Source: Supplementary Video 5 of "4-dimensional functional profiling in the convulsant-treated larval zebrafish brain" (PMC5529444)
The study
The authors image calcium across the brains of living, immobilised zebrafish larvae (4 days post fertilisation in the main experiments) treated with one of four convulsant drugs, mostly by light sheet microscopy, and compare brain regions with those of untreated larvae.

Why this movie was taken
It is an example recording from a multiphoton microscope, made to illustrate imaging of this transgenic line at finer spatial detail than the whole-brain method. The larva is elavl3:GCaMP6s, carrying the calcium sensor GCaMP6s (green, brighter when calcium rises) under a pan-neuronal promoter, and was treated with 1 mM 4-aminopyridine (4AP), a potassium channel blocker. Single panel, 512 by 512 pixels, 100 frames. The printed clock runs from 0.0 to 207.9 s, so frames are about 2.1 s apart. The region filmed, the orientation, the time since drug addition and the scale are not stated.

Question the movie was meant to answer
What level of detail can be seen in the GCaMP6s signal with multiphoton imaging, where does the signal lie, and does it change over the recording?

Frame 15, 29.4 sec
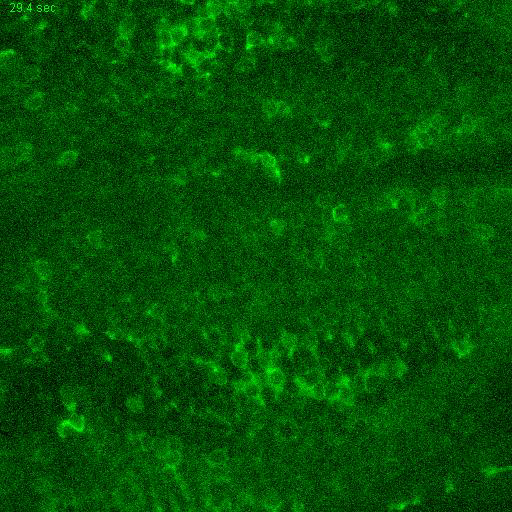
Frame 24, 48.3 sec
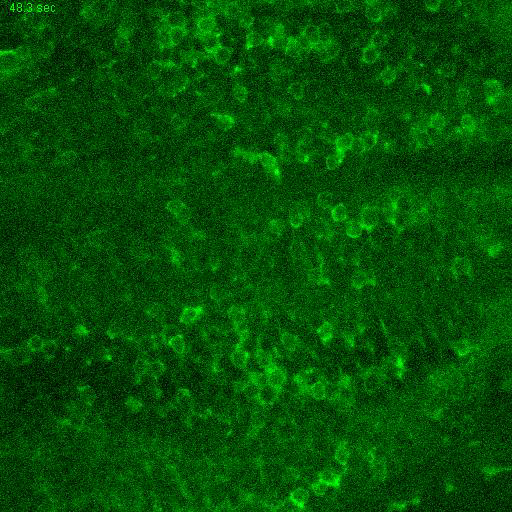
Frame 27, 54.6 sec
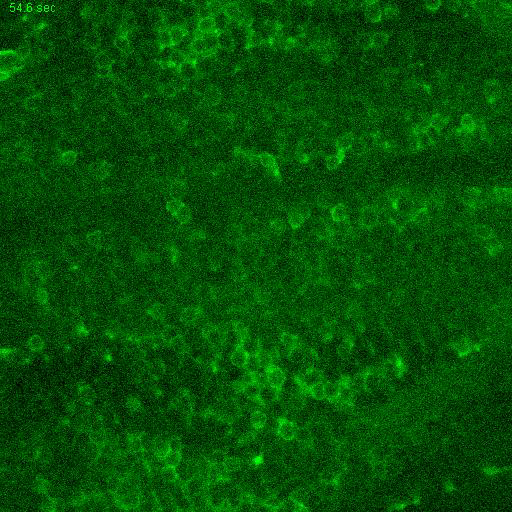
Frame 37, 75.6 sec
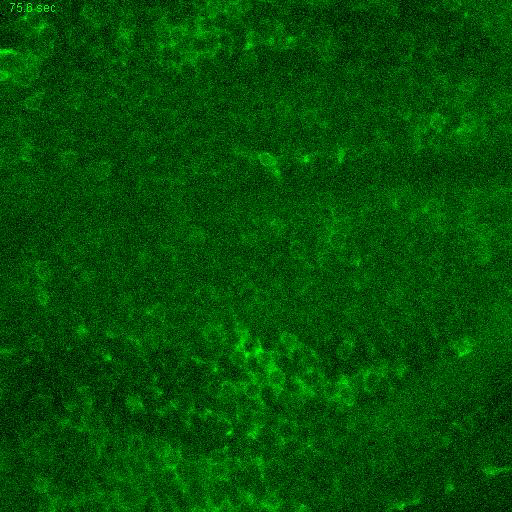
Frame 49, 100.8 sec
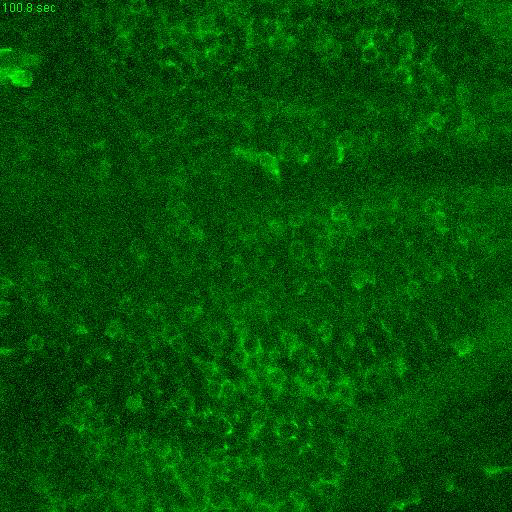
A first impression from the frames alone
A one-way, spreading bright focus that stays bright when the opening ensemble returns. Seen: this place is faint at 0 s, has a bright streak by about 29-46 s, gains an extremely bright soma at 77.7 s, widens from about 111 s and ends as a filled body ringed by smaller cells. The notes favour more somata entering the section. However, the tailed cell and neighbouring band cells close to this edge look much as they did at 0 s when they relight at 174 and 191 s, yet the cluster does not return to its faint opening state. That makes depth drift alone less convincing. Inference: sustained calcium overload in one cell, perhaps excitotoxic or laser injury, recruiting its neighbours; a filled nucleus is known to accompany unhealthy GCaMP-expressing cells. A local tilt or a cell pushed in from the side remains possible.

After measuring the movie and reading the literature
Lasting bright cell cluster at one edge
In one drug-treated fish brain, a group of cells at the edge of the picture becomes bright over three minutes and stays bright as a group, but the movie cannot tell whether the cells are overloaded with calcium, injured, or partly pushed into view.

This is one cluster in one movie of one animal, with no z-stack, structural marker or viability dye. Calcium overload, injury and recruitment of neighbours cannot be tested here, and what follows is limited by that.

The observation itself holds. Most neurons in this 4AP-treated larva flash together and fade, but at the left edge a cluster builds and is still bright when the wave returns at 174 and 191 s. The box around it rises from 78 to 162 grey levels, and all three patches that pass a test for one-way gain lie in it, none elsewhere.

The details narrow the story. The site was not blank at 0 s: a filled oval brighter than its surroundings was already there. Of seven profiles traced, two come on abruptly, within one to three frames; one rises in two stages; four rise gradually. Abrupt onsets also occur in other cells of the field. At least two cluster profiles fade again, and the outer limit advances only about 8 px before stopping. "Spreading" is therefore modest, and the order does not show that one cell recruited the next.

Bright structures do move here: a streak by 10 px and the edge of the filled body by about 20 px, against 1-2 px for the field. Whether the dim tissue beside them also deformed is less sure. Compared with 13-24, three of six touching tiles in frames 67-82 match worse than 95% of controls; compared with 25-37, only one of six does. The first reader's doubt about uniform drift is supported, but local displacement remains open.

The paper's only figure of this experiment, Supplementary Fig. 11, shows the same field without the bright cluster and is probably another series. The text does not mention it.

I put a troubled spot with prolonged high GCaMP signal plus local displacement at 40%, mechanical entry of already bright cells at 35%, ordinary long 4AP activity at 18% and artefact at 7%. The two abrupt onsets argue against mechanical entry alone; the four gradual ones fit it. The scan-edge position makes laser exposure possible, but the rest of that margin does not brighten. Frames are intensity-normalised, so amplitudes are relative.

The nearest known result is GCaMP-filled, unresponsive neurons in injured mouse slices, including under 4AP. What would be new is only the living fish and the build-up over minutes, if injury were shown. A z-stack with a structural marker and a viability dye would decide.

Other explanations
1. Mechanical entry or local tilt of already bright cells (35%). FOR: 4 of 7 gradual onsets; streak and filled-body edge move 10-20 px; an oval already at the edge at 0 s, and reaching only ~10 px in, by eye, in Supplementary Fig. 11 against 22 px in frame 1. AGAINST: the main soma more than doubles in about two frames with no matching movement. Uniform depth or lateral drift alone is unlikely: tiles elsewhere match at median 0.77 and field shift is 1-2 px.
2. Ordinary long-lasting 4AP activity of a local group (18%). FOR: other cells also step up; two profiles fade, one at the f83-84 wave. AGAINST: no other site gains persistently; lasts far longer than the quoted GCaMP6s half-decay of 1.8 s; does not explain the moving edges.
3. Display or detector artefact (7%). FOR: normalised frames; alternate lines differ inside the body (187 vs 204; tissue 80.9 vs 80.8). AGAINST: cell-shaped; strip just outside stays 57-73.
Laser damage is one possible cause inside the leading reading: the site is at the scan edge. AGAINST it: the rest of the left margin does not rise (70.1 to 68.1). It cannot be separated from drug or mounting injury.

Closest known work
Nearest: PMC11232372 (opened). GCaMP6s-filled, tonically bright neurons in injured neonatal mouse slices accompany propidium iodide uptake, increase with incubation and do not respond to 4AP seizures. Same: lasting bright, filled look beside 4AP-responding tissue. Differs: slice, injury proven by dye. What is left as new is only a living fish and the minutes-scale build-up, with injury unproven here.
PMC5583756 (opened): zebrafish neuronal calcium overload after a brain-wide wave in cardiac arrest, with TUNEL; global, not focal.
PMC7645799 (opened): hyperexcitation and apoptosis in zebrafish larvae; no focal spread in passages read.
PMC6424556 (opened): PTZ and 4AP single-neuron imaging in zebrafish; passages read describe short, low-amplitude 4AP transients.
PMC4208781 (not opened; abstract): multiphoton photodamage raises endogenous fluorescence; a lead only.

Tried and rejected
Uniform drift as full cause. Global brightness scaling: fixed streak stays ~155. Unmasked mosaic comparisons gave a stronger local change but are biased by bright spots and are not relied on; the masked version weakened it to 3 of 6 and 1 of 6 touching tiles, and some control tiles matched as badly (minimum 0.46, mostly near the low-texture gap). General left-edge brightening: none. Claim that all cells come on in steps: rejected, 2 of 7. Wide-field movies: uninformative. Literature searches gave no direct match.

